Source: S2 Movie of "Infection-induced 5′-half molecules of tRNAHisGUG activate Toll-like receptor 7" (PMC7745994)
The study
The authors use human macrophages derived from the THP-1 monocytic cell line. They ask whether 5′-tRNA halves (RNA fragments running from the 5′-end of a tRNA to its anticodon loop) respond to mycobacterial infection or Toll-like receptor stimulation, and whether extracellular vesicles (EVs) carry them between cells.

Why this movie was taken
It is a quality check of the EV isolation. Culture medium from macrophages treated with LPS (a bacterial cell-wall component) was cleared of cells and debris by successive centrifugation, ultracentrifuged at 110,000 g, washed in PBS and pelleted again. The resulting fraction was examined by nanoparticle tracking analysis on a NanoSight NS300, a method that follows the movement of individual particles in liquid to estimate their size and number. This is a raw single-panel greyscale video of a particle suspension, not of cells. No dye or marker is described for it. A companion movie shows PBS alone as the negative control. Frame interval and scale are not given.

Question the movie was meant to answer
Are there particles in the isolated fraction, and if so, how many are there and how do they move?

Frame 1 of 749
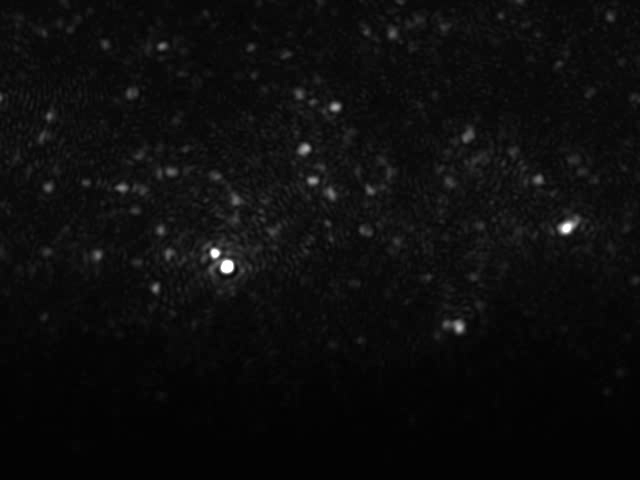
The LPS-treated macrophages have released particles into their medium, and the fraction pelleted from it holds roughly eighty separate scatterers in this field, most of them dim and a few very bright. From other work, macrophages shed membrane-bound vesicles in two main ways: multivesicular endosomes fuse with the plasma membrane and release exosomes, typically 50-150 nm across, and the plasma membrane buds off larger microvesicles. Toll-like receptor signalling can change this output, and the lipid bilayer can shield RNA cargo such as tRNA halves from extracellular nucleases.

With no dye described, contrast probably comes from laser light scattered by each particle. Scattering rises very steeply with size, so the wide brightness range suggests a mixed population, although depth of focus and uneven illumination also contribute. The saturated, ringed particle with a bright neighbour may be a large vesicle, a cluster or an aggregate; spot width does not give its diameter.

Water molecules should jostle these particles into Brownian motion, faster for smaller ones, and the tracking will convert that into hydrodynamic size. One frame shows presence, not motion. The companion PBS movie never shows more than three such spots at once, so the buffer does not account for them, though its camera settings may differ. Nothing here shows a membrane or RNA, and protein aggregates or serum-derived particles could co-pellet.

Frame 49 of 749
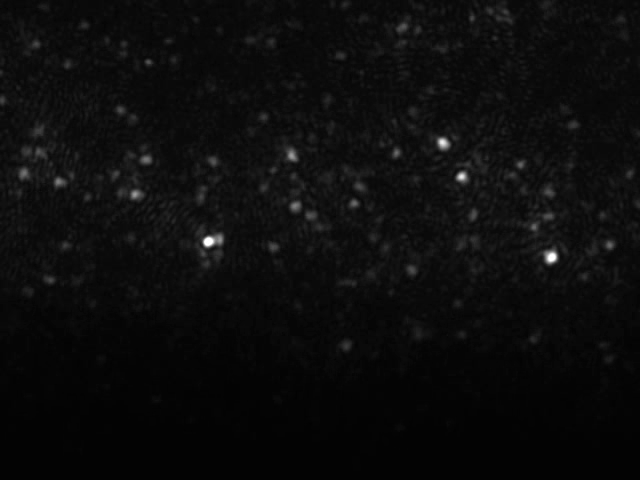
The particles now show that they are freely suspended: each followable one wanders on its own path, as expected when water molecules strike a submicron body unevenly. Of the two brightest scatterers, the left one shifts slightly upward and the right one slightly downward. Both, along with a fainter central particle, also edge leftward, so a weak shared flow probably adds to the diffusion and must be subtracted before motion is converted to size. Many dim particles cannot be matched confidently over this interval. Several dozen remain visible, with no clear gain or loss.

The left bright particle, or close pair, repeatedly dims and brightens while staying nearly in place. This weakens my earlier use of brightness as evidence for mixed sizes. Vertical diffusion through the focal plane and laser sheet, tumbling of an irregular aggregate, or interference between neighbouring scatterers could each cause this. None requires vesicle fusion or breakup, and the motion still cannot identify a membrane.

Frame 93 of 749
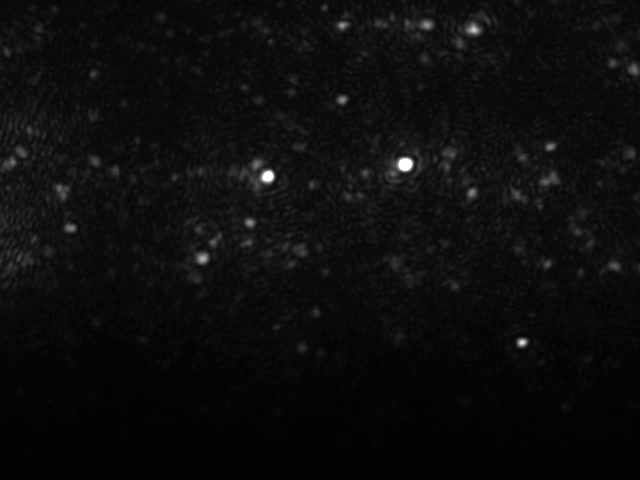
The suspended particles keep diffusing, and their brightness proves even less stable than I thought. The central scatterer that now looks newly bright was present throughout: it wandered left and downward as a dim spot, flared, faded, then saturated. The one low on the right likewise brightened near its earlier position. Meanwhile the left bright particle, or pair, alternates between saturation and a faint cluster many times, saturating again just before this frame, while the upper right one dims and comes back ringed. Because these changes are out of step, a laser-wide fluctuation cannot explain them. Motion in and out of focus, rotation or changing interference between close scatterers probably does, without vesicles fusing or bursting.

My first note's reading of a saturated, ringed spot as possibly large or aggregated is therefore weak.

The particles share a mainly leftward drift with a weaker downward part, on which each adds its own random steps: several sink by unequal amounts, and one moves right as others move left. Flickering can break tracks and lower counts, so the number visible at one moment is not the number present.

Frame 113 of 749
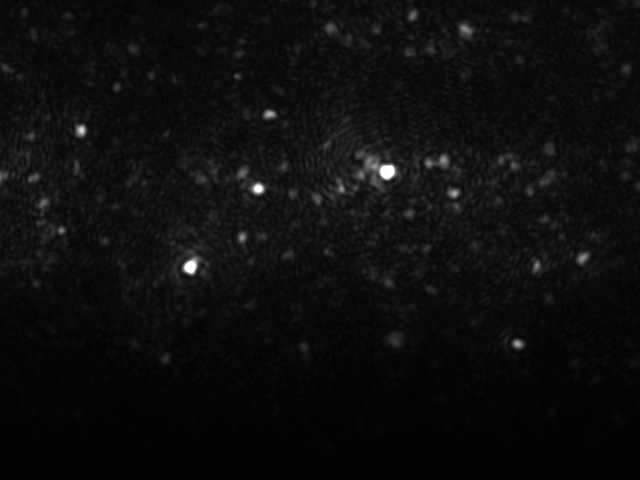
The suspended particles keep diffusing, and the flicker now points more to tumbling or interference than to drift through focus. The lower-left scatterer saturates, fades to a faint elongated spot, saturates again, fades and returns, while its net travel stays close to one spot width. Brownian motion has no preferred axis, so a body that wanders this little sideways should rarely leave and re-enter the focal depth so fast; I now rank motion through focus lower, though the sheet thickness is unknown. The two central scatterers also fade and return at different times, and when dim they show several weak lobes. Irregular aggregates or close groups of vesicles rotating in coherent light would probably do this; a single spherical vesicle would not by rotation alone.

Most trackable particles moved leftward and slightly downward by unequal amounts, so the shared drift persists beneath the diffusion. Over twenty frames a particle's random steps are about as large as this drift, so the small movement of those low in the field needs no uneven flow.

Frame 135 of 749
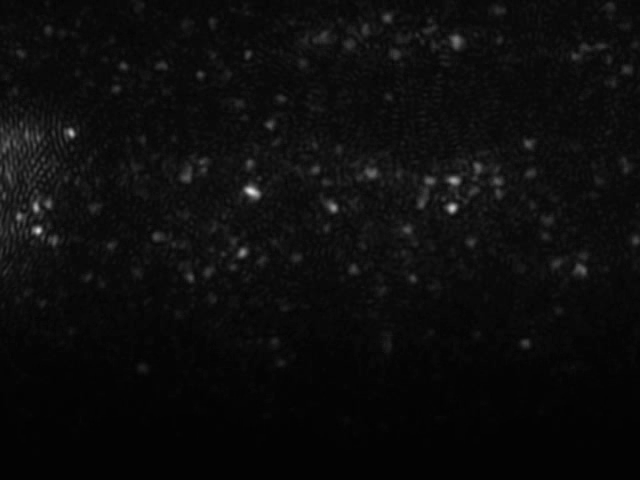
The particles keep diffusing on the shared leftward and downward drift, but unequally: the low-right scatterer moved right, and a faint low-left one appears to have travelled farther than most, as independent random steps allow over so few frames.

The lower-left scatterer fades, shows two weak lobes, saturates three more times with dim spells between, then almost vanishes, again staying near one place. Its central-left neighbour alternates between round, elongated and lobed forms, favouring a tumbling aggregate or close group over a single spherical vesicle. The brightest central particle flickers too, saturating twice more, and then fades to a weak spot while moving left, and has not recovered. It may be drifting out of focus or still rotating, so this is not evidence of rupture.

Curved fringes strengthen at the left margin, perhaps from a strong scatterer just outside the field. Nearby spots may therefore include interference, making local counts less reliable. No particle is now strongly saturated, yet dozens remain visible, with no clear loss of material.

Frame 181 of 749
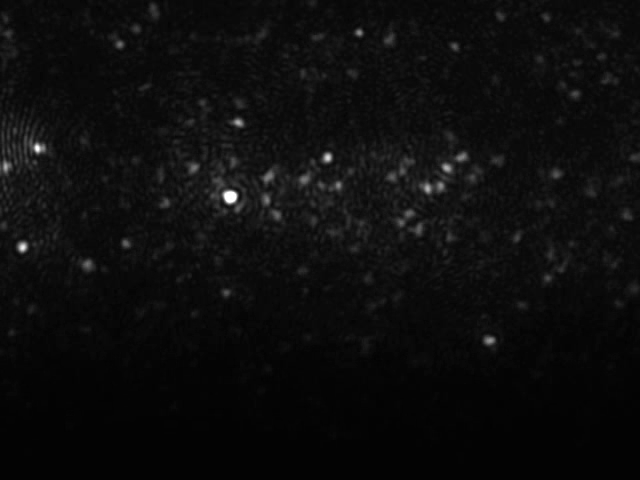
The particles keep diffusing on a drift that carries them leftward and more weakly downward. The central-left, lower-left and upper-left scatterers all move left by unequal amounts; the two at far left clearly sink, and so does one right of centre. The low-right one reverses its earlier rightward step and travels farther left than the central-left one while staying almost level, as random steps on a shared flow allow.

The central-left scatterer flares, dims and saturates again along one continuous path, so it is an intact body and not a vesicle that burst. Slow tumbling would be informative: rotation slows with the cube of size, and a 100 nm vesicle reorients in under a millisecond. But exposure time, which is not given, decides which rotations blur out, and this scatterer jitters only modestly less than its dimmer neighbours. It is therefore probably somewhat larger than most, or a small group whose scattered light interferes; a much larger aggregate is not supported.

The left-margin fringes fade and return without any strong scatterer entering, so my inference that one was approaching is unconfirmed.

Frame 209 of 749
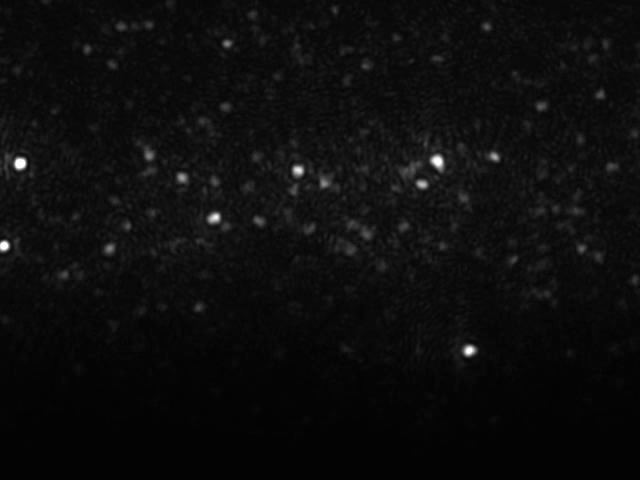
The suspended particles keep drifting together leftward and downward, with diffusion superimposed. Those I can follow, including the low-right scatterer, move left by broadly similar amounts, but their vertical steps differ: the central-left one sinks clearly while the lower-left one stays almost level. Shared flow explains the common part and independent molecular collisions probably the rest. The lower-left particle has reached the field edge, so flow exchanges the sampled population as well as biasing tracks.

The same four strong scatterers fade and recover out of step, and the central-left one regains brightness near where it dimmed. The pair that brightens right of centre probably arises from weak spots already drifting there, so it need not mean fusion or new release.

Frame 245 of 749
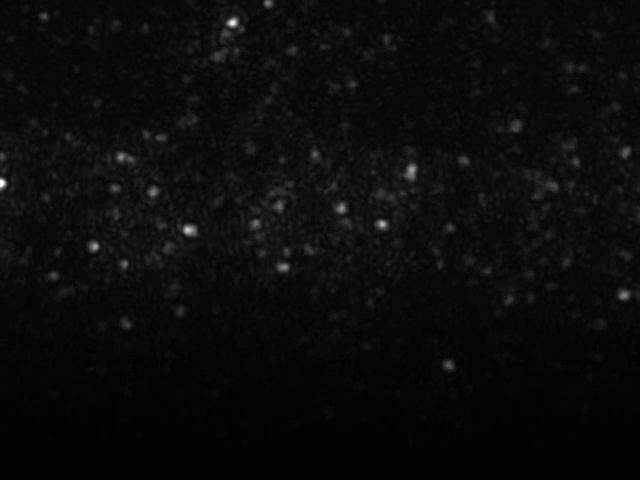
The isolated particles keep diffusing on the leftward, downward drift, and the flow is renewing the sample: the lower-left scatterer has left the field, the upper-left one is now cut by the edge, and a bright one has appeared near the top. The newcomer flickers up from faint lobes at nearly the same place, so it probably came in through the focal depth or was there unseen, though drift across the top border is also possible.

The low-right scatterer vanishes, returns dim, saturates and fades again along one path, which shows how a particle still present can drop out of a count. The central one sinks while faint, saturates briefly beside a weak neighbour, then fades; nothing here requires fusion or rupture.

Most particles I can follow travel left together, but the central one moves left far less while it sinks far, and another stays nearly level. The scatter thus appears in both directions, as diffusion predicts, and is no larger than random collisions should produce over this interval.

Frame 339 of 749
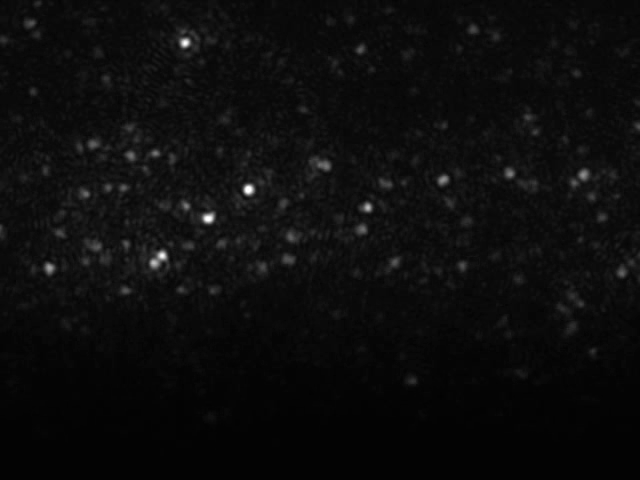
The particles are still diffusing while being carried left and downward together, and none of those I can follow is lost except by leaving the field, as the upper-left one has. The top, central, lower-left and low-right scatterers all share this direction, but their leftward travel differs about twofold and their downward travel by a similar factor. Similar spread on both axes fits independent diffusion on one shared flow.

The downward part is unlikely to be settling: a 100 nm vesicle sinks only around a nanometre per second, which is why pelleting needs 110,000 g. Bulk flow is likelier; aggregates could settle faster, and nothing here says which way gravity points in the image.

The top scatterer fades into scattered lobes and re-forms on the same path. The lower-left one saturates, then resolves into two touching spots; a close pair or interference would explain that without vesicle fission. The far-right flare also dims again, so these changes report scattering, not new release.

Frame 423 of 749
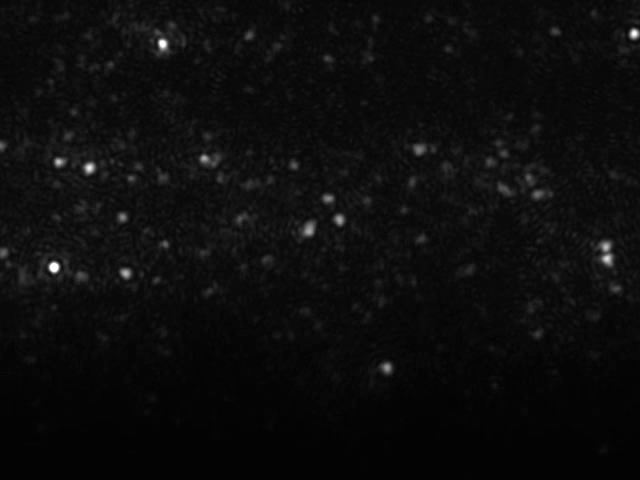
The suspended particles keep diffusing on the same leftward drift, and its weaker downward part persists. The central scatterer and several others in the middle of the field sink clearly, while the top scatterer ends level and the low-right one rises slightly, both moving left by similar amounts. Random steps over this interval are about as large as the drift, so such exceptions do not mean that the flow has changed. The top scatterer's early leftward run followed by wandering almost in place fits the same picture.

A bright particle has appeared at the upper right edge, as expected if leftward flow brings in fresh suspension. The central scatterer sinks and saturates, then fades. A strong flare near the same place is probably the same body, but it has faded again, so I cannot prove its identity. Likewise, the saturated lower-left spot follows a dim spot there and need not be the earlier pair. Such gaps limit the track lengths available for sizing, without implying that vesicles ruptured.

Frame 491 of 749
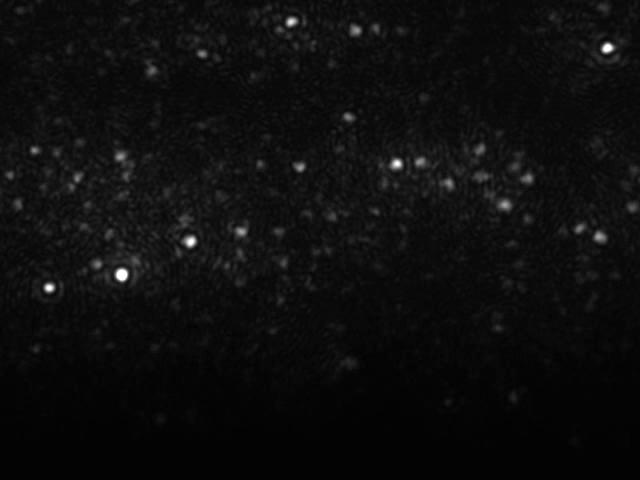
The suspended particles keep diffusing while the drift still carries most followable ones left and, more slowly, down. The central-left scatterer rises from a faint spot and travels left and down along one path, but it flickers like the others, dropping to a faint spot several times before it brightens again. The low-left one, now saturated, stays almost in place along a continuous path, although it too repeatedly dims and saturates. Diffusion against the flow is enough to explain its small net travel.

The old top scatterer is now a dim spot slightly left of and below its former place. The bright one farther right is a newcomer that appeared near the upper edge, showing that flow or diffusion through the focal depth still renews the sample.

The right-hand pair gives way to one saturated spot, then weak lobes, then separate spots. Such reversal favours changing interference between close scatterers over vesicle fusion followed by fission.

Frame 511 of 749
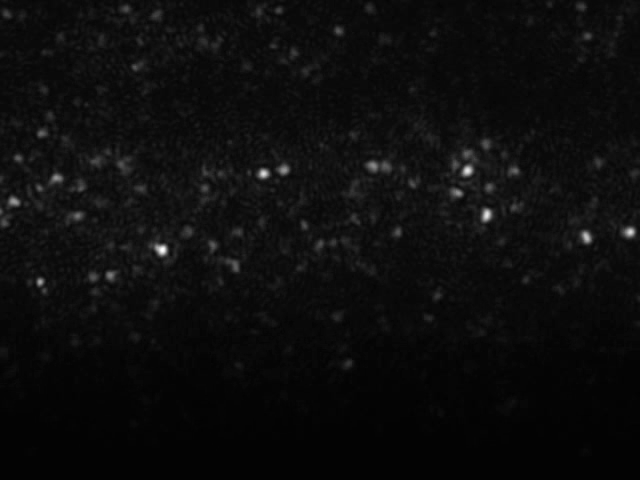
The suspended particles keep diffusing on the leftward drift, with wide individual variation. The central-left scatterer travels left and slightly down, and the low-left pair and the one right of centre also go left, by smaller amounts. The upper-right one goes left but rises. At far right, one of two neighbours moves steadily rightward while its companion barely shifts, so the two separate. That is farther than diffusion usually carries a particle in so few frames, so this one may be smaller than most, may ride a local eddy, or may have been confused with another dim spot.

The central-left scatterer almost vanishes early on, then returns bright on the same path. The upper-left scatterer likewise saturates, breaks into weak lobes, brightens again as a ringed spot and fades within about one to two spot widths. It is therefore the same surviving body, probably with changing interference or orientation. Fewer saturated spots now do not mean that vesicles were lost.

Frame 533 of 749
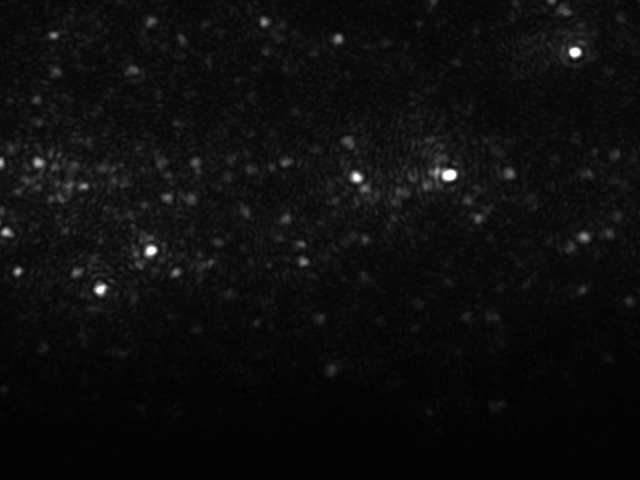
The suspended particles diffuse on the leftward drift. The central-left, low-left, centre, right-of-centre and upper-right scatterers all travel left, but their vertical paths differ: the central-left one ends level, the low-left and upper-right ones sink, and one near the left edge rises. A shared flow with independent molecular collisions explains this pattern.

At far right, the neighbour that had been advancing steadily rightward now first moves back left. That favours diffusion over a fixed local flow, although similar dim spots soon make its identity uncertain.

The upper-right scatterer starts faint, then repeatedly saturates and dims within a few frames along one short path. The right-of-centre one passes from weak lobes to saturation and back. More spots are saturated now, yet several were already present, so the suspension need not have gained material. Tumbling or interference remains the likely cause; neither identifies a vesicle.

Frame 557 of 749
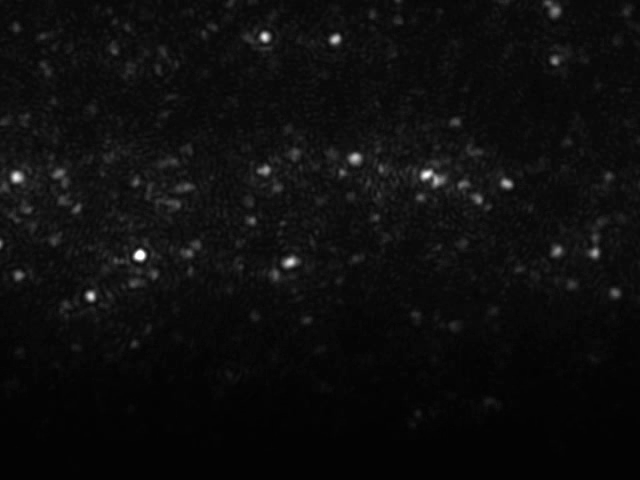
The suspended particles keep diffusing on the leftward drift. The central-left, low-left, low-centre, right-of-centre and upper-right scatterers all travel left by unequal amounts, and the upper-right one makes its leftward run mostly after its first few positions. Of two particles near the top, one wanders and ends almost where it began, while its neighbour mainly sinks. Random steps over so few frames exceed the drift, so diffusion alone can explain them.

The right-of-centre scatterer blurs into weak lobes and then recovers, and the low-centre one saturates, nearly vanishes and saturates again; neither needs rupture. The centre scatterer becomes two weak spots, and the bright one now just above is probably a different particle, so this is not fission.

In other work, extracellular vesicles scatter weakly because their refractive index, about 1.39-1.41, is close to water's (PMC3760643). The many dim particles may therefore be better vesicle candidates than these bright flickering ones, but are the hardest to track.

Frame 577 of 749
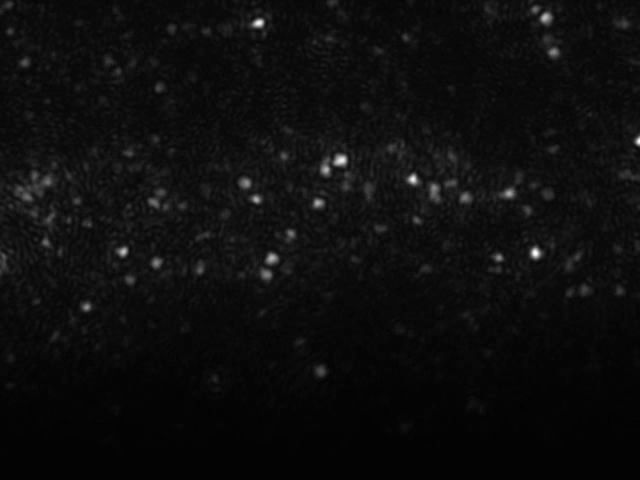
The suspended particles keep diffusing on a leftward drift that still exchanges the sample. One bright scatterer leaves across the left edge while another appears at the right. Curved fringes persist at the left margin after that exit, giving some support to the off-field source I had left unconfirmed.

The far-right scatterers and the central-left one travel left, but the upper-right pair barely moves sideways, a mid-level particle to the right of centre stays almost level with its start, and one top particle rises. In twenty frames random steps outweigh the drift, so these differences are expected of diffusion and say little about the flow.

The central-left scatterer nearly disappears and returns on its path. At centre, two neighbours are both bright, then the left one dominates, then the right one, while both stay nearly in place. This is not fusion. If tracking swapped one for the other, the false step would make the particle seem more mobile and therefore too small.

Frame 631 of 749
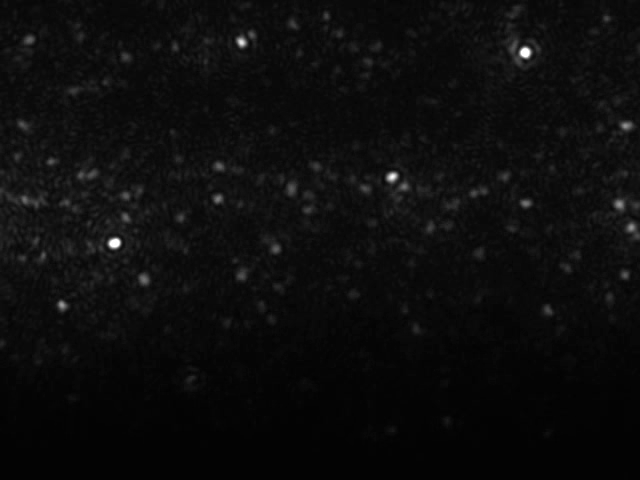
The suspended particles keep diffusing on the leftward drift, and their differing wander is the property this assay converts to size. The low-left scatterer slides left almost level, with hardly any vertical jitter. A mid-level one toward the right instead rises, drops by a few spot widths and ends right of its start, against the flow. Smaller particles diffuse faster, so the second may have the smaller hydrodynamic size, but two short tracks cannot establish it and local flow could contribute.

The upper-right pair, nearly stationary sideways before, now joins the leftward motion, so its earlier stillness was temporary. One member ends saturated and ringed while its neighbour sinks toward it and becomes hard to separate; that is probably close approach or glare, not vesicle fusion.

The central-left scatterer nearly disappears twice yet returns along one short path, drifting left only slightly. The two bright central neighbours dim into weak spots whose identities I cannot follow, which breaks tracks without showing particle loss.

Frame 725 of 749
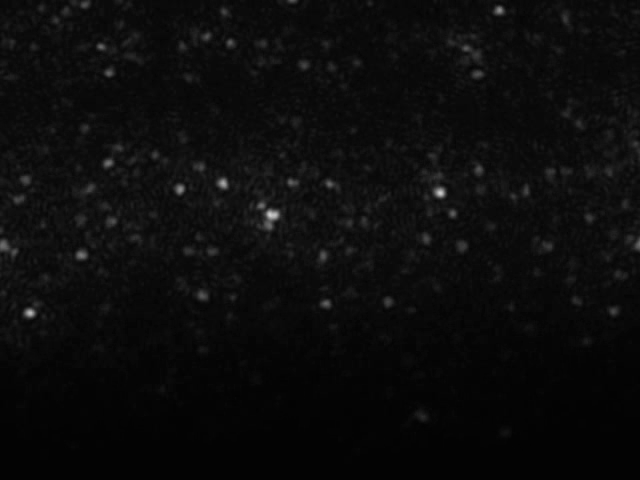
The suspended particles keep diffusing on the leftward drift. The low-left scatterer slides steadily left and sinks slightly, while the upper-right group goes farther left, flaring and breaking into lobes along its path. The central-left scatterer also drifts left, but sinks, rises and sinks again, a reversal expected of diffusion. The top scatterer saturates and dims many times along one path, first wandering almost in place, then sinking by a few spot widths and ending slightly right of its start, so its random steps have outweighed the leftward flow.

A ringed particle low in the field drifts left while staying ringed, so it is probably out of focus. Near centre-left, one bright spot becomes two, then a lobed cluster, which needs neither fission nor fusion. A newcomer crosses the top border.

Dozens of particles persist with no clear loss, so the fraction contains mobile, diffusing particles that are probably submicron. Showing that it is vesicles carrying tRNA halves needs membrane markers and RNA protection tests.

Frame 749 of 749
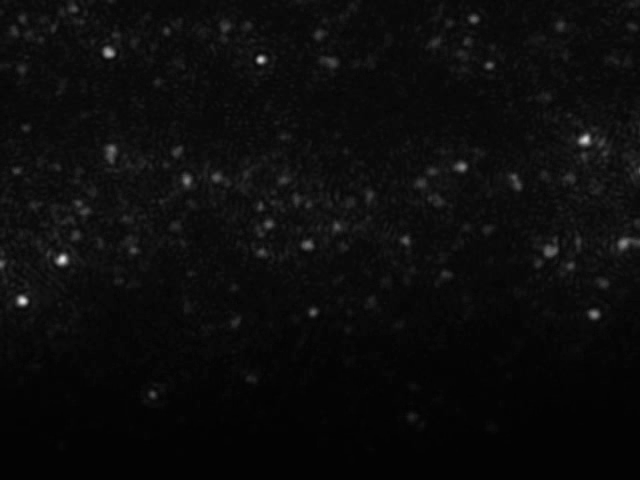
The suspended particles keep diffusing to the end of the recording, still on a shared drift to the left and slightly down. Individual paths scatter around it. The low-left scatterer edges left but now rises instead of sinking, while the bright one just above it goes farther left and sinks slightly. Right of centre, one particle drifts left while a brighter one just below it stays almost in place and fades. A scatterer near the top flares, then moves right and up against the drift, which independent diffusion allows.

In the upper left, two spots close together become one bright spot; unresolved neighbours or interference explain this without vesicle fusion. The central cluster breaks into lobes, brightens and fades nearly in place, and the particle flaring at upper right probably follows a dim spot already there, so neither shows gain or loss.

The fraction therefore holds about eighty detectable particles per view, as many as at the start, where the PBS control shows three or fewer. A concentration still needs the imaged volume and dilution; vesicle identity and RNA cargo remain untested here.

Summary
Macrophages release vesicles from multivesicular endosomes and by budding from the plasma membrane; ultracentrifugation pellets them with anything that sediments alike. This movie shows the resulting suspension, with no cells and therefore no release. Times are frame numbers because the interval is not given.

The fraction holds about eighty detectable scatterers per view (67-96 by one fixed criterion), most dim and a few saturated, with no net gain or loss from frame 1 to 749. Particles wander on individual paths, and after the shared drift is removed their spread grows in proportion to time and almost equally in both directions, as Brownian motion predicts. The drift itself runs leftward throughout, moving suspension by roughly a quarter of the field width over the recording, with a weaker downward part in nearly every interval. Over short intervals the random steps exceed the drift, so single particles that rise, stand still or move right do not show uneven flow. Bulk flow is likelier than settling for such small bodies, but the direction of gravity in the image is not given.

Strong scatterers repeatedly fade, show lobes and recover along continuous paths (frames 49-245, 433-631), so dimming need not mean rupture. Flow exchanges particles across the field edges (frames 209-245, 423, 577).

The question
Particles are clearly present: about eighty at any moment, against three or fewer in the PBS control movie counted the same way. The buffer therefore does not explain them, although the PBS background is brighter and its camera settings may differ. They move as freely suspended bodies, by Brownian motion on a slow, nearly uniform leftward and slightly downward drift. In other work, steady drift in this method is a sign of bubbles or loose fluid connections (PMC3760643), and it must be subtracted before sizing.

How many there are remains a count per view. Flicker hides particles that are still present, interference can create extra spots, and concentration needs the imaged volume and dilution. Size needs the scale, frame interval and drift-corrected tracks. Nothing here identifies membranes, macrophage origin or tRNA halves.

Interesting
First, the strongest scatterers flicker out of step and show lobes (frames 93-209, 511-557). Some may be irregular aggregates, which ultracentrifugation is reported to cause (PMC5599601) and which this method cannot tell from large vesicles (PMC3760643). Yet the brightest quarter of tracked particles diffuses only about a fifth less than the rest, so most are probably modestly larger rather than huge; interference or focus could do much of the flickering. Confidence is moderate to low. Electron cryomicroscopy, and comparison with size-exclusion isolation without pelleting, would test it.

Second, the many dim particles could be the main vesicle population, because vesicles scatter weakly, but small protein particles or lipoproteins could look alike. Confidence is low. Density-gradient separation, fluorescent tetraspanin labelling and tracking before and after detergent would test it; RNase protection with and without detergent, after protease, would test RNA enclosure.

Third, close neighbours merge optically and separate again (frames 423-491, 631). Brief vesicle contact is possible, but unresolved passing or interference is likelier. I am fairly sure fusion is unproven, and very unsure of contact. Serial dilution should reduce chance encounters, and two-colour labelled vesicles would reveal lasting association or lipid mixing.

